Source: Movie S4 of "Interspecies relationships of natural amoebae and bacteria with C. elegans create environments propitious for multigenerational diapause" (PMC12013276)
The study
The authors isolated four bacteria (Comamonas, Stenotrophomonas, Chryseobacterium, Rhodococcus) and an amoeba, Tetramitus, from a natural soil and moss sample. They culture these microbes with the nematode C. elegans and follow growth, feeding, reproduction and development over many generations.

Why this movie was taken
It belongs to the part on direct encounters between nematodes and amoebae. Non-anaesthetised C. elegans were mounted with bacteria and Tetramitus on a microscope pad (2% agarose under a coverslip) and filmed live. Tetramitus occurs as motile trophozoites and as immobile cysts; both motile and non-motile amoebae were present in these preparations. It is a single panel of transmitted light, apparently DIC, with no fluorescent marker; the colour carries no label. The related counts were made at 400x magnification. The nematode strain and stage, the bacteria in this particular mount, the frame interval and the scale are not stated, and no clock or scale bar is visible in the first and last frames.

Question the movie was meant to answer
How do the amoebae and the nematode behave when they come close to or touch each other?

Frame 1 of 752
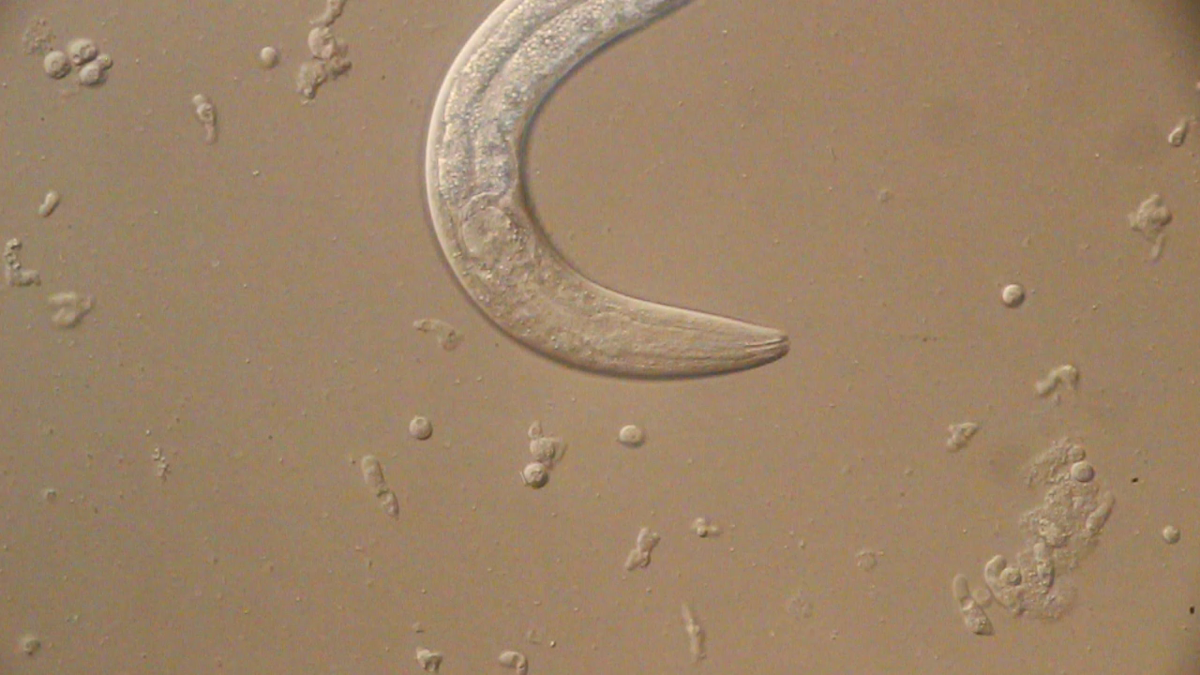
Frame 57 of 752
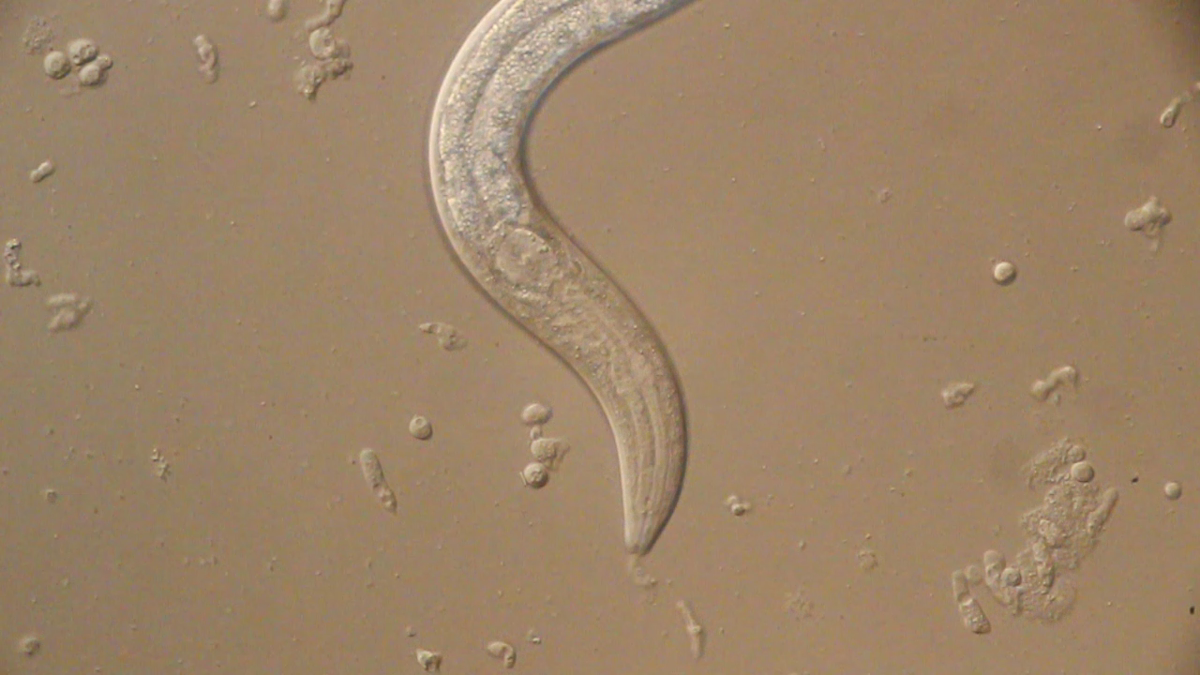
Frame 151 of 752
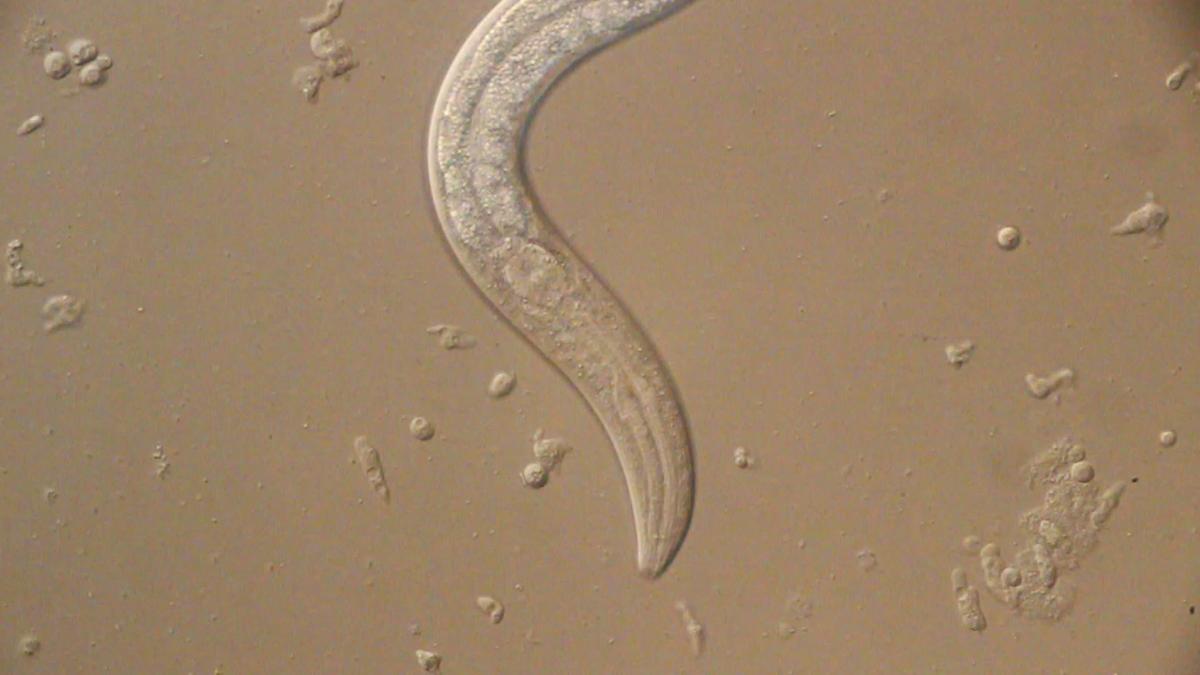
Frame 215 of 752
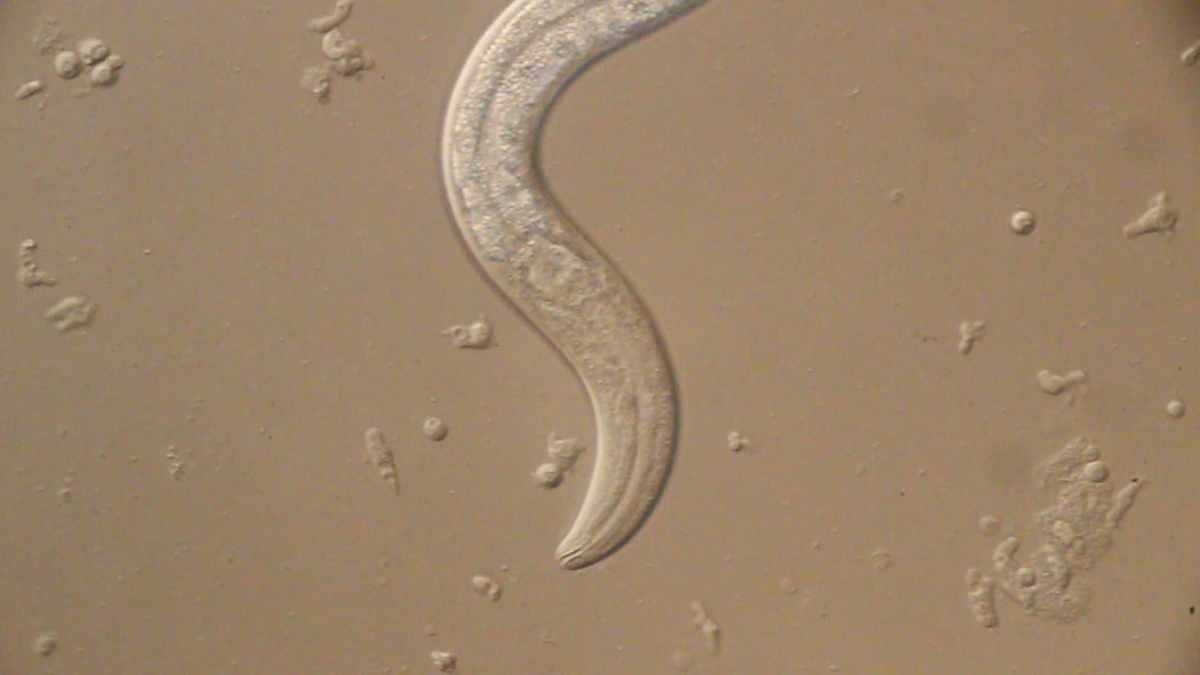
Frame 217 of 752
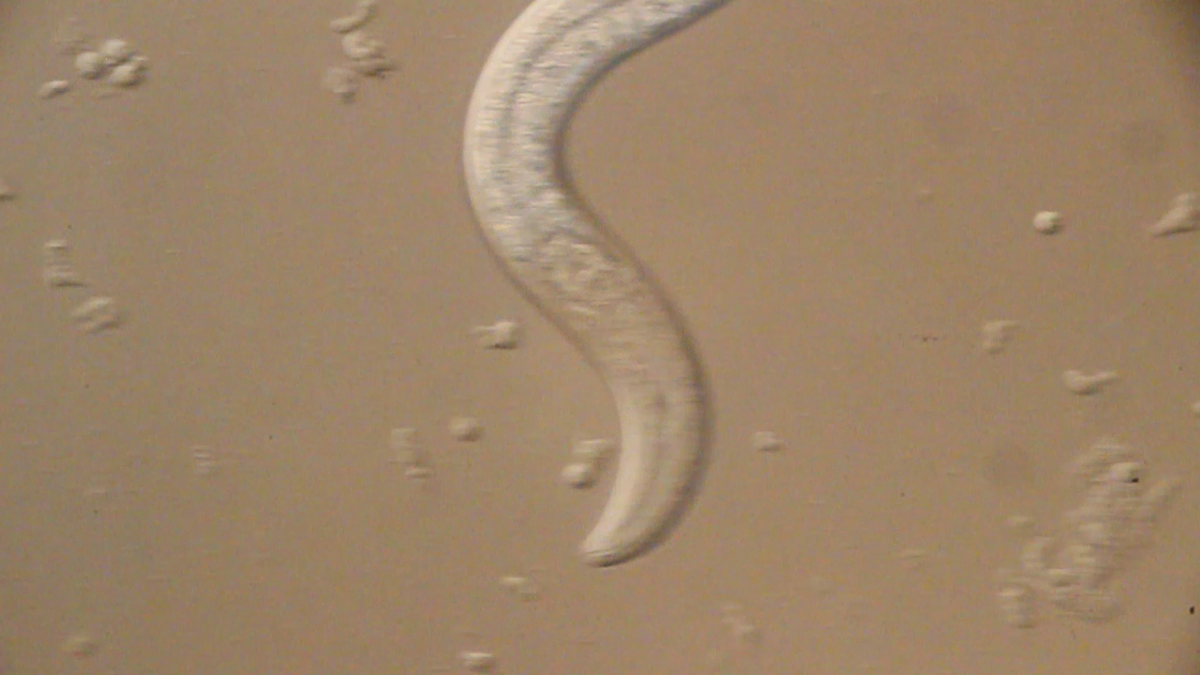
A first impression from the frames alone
A lobed trophozoite vanishes at the mouth within about six frames of contact. The frames show a lobed amoeba in the path of the lips at 43 and none in its place by 57. The notes record near lobes flattening at the mouth from 49 and nothing outside by 55. Established knowledge: the C. elegans pharynx takes in bacteria-sized food by suction. Inference: a bacterial grazer can take in, or rupture and drink, a much larger spread protist. This would make the encounter predation and not only competition. Passage down the pharynx is not seen.

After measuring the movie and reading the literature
Worm sucks in an amoeba, then expels debris
In one filmed encounter a nematode draws a whole amoeba into its mouth within a few video frames, pushes out broken fragments, and the fragments disappear again in front of the mouth; that nematodes eat these amoebae is already the paper's own conclusion.

Tests that would prove swallowing (labelled cytoplasm, high-speed film of the mouth, a focal series) cannot be run here, and looking for a bolus in the pharynx found none that could be resolved. What follows about the gut is inference.

One trophozoite in Movie S4 does vanish at the mouth. It sits still until the sweeping head touches it at frame 49; it is shortened at the lips at 51, a stub at 53, and nothing is outside at 55. Drift is at most 0.2 px, there is no splice, and no intact cell is left when the head moves away. Hiding or displacement is very unlikely.

The first reader stopped too early. At 57 a flocculent strand leaves the mouth and at 59 it is a cloud of bright granules. Patch contrast rises from 1.6 to 4.6-5.0 and falls to 2.2 at 61; a wider patch gives 1244, 3628, 4099 and then 1534, the last within the pre-contact range of 1246-1544. A granule and a faint smear remain. The cell was therefore broken, and some of it came back out. Whether the debris was then sucked in or dispersed is untested; I favour suction at 0.6.

Across S3 and S4 I noticed three spread cells that met the lips. Two of three were lost. The S3 cell went slowly, over about 150 frames: it shrank, became a ring, then fragments that disappeared at the lips. It was never seen to enter whole and may have been damaged beforehand, so it supports break-up at the lips more than rapid ingestion. The third cell, later in S4, rounded into a sphere by 693 after the contact at 685-687 and stayed whole to 751. The head had been against or very near it around 561 and 645-657 with neither rounding nor loss. Contact alone therefore does not fix the outcome. Expelled debris followed by its loss is 1 of 3.

The source paper already reports that nematodes readily ingest trophozoites but not cysts, that amoebae often round up on contact, that most trophozoites are dead after encounters (Fig. 7C), and that none is recovered alive from the gut. Predation is the authors' own conclusion. I did not find the expelled fragments described. Spitting is known in C. elegans after noxious taste or light and could explain them, as could simple backflow.

The observation is confirmed for one cell, with an addition; ingestion plus rupture fits best; the finding is not new.

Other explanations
1) Burst outside by the lips, little ingested: about 0.1. For: debris at 57-59, smear at 65-71; the S3 cell broke up outside the lips. Against: the cell is gone at 53-55 before any debris appears, and the strand starts at the mouth.
2) Displaced under or beside the head: about 0.02. Against: no intact cell when the head moves off.
3) For the debris only: active spitting, known from noxious taste or light, versus passive backflow from an oversized mouthful. Not separable; pump and valve states are not resolved.
4) Splice, drift or focus artefact: under 0.02.

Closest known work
Nearest: PMC12013276 (source, opened in passages). Same movie and same conclusion of ingestion; I did not find the expelled fragments described.
PMC8331187 (opened, passages) and PMC8331175 (opened in full): C. elegans spits pharyngeal contents after noxious taste or light. Same: ejection through the mouth. Different: beads or bacterial food, not a broken protist.
PMC9489281 (opened, passages): says soil amoebae can fall prey to nematodes, citing Kessin et al. 1996. Same: nematode eats amoeba; no mouth-level detail in the passages read. PMC39369 (Kessin) could not be opened.
PMC11508163 (opened, passages): bacterial-feeding nematodes and Legionella; passages read say nothing on eating amoebae.
Left as new: one event of fragments leaving and disappearing again at the mouth, a detail and not a new kind of result.

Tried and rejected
Displacement under the head: rejected. Splice or drift: rejected. Footprint segmentation during contact failed because cell and worm merge; a fixed patch was used and clearly detects the debris. Pharyngeal bolus by eye: none resolved, uninformative at this resolution because no positive case was available. Pump timing: not attempted, frame interval unknown. My first draft said the second S4 cell rounded on contact; a check shows that the head had already come up against or very close to it around 561 and 645-657 without rounding or loss, so that claim is withdrawn. Nine literature searches gave no other account of C. elegans breaking a protist at the mouth; open-access coverage is partial.

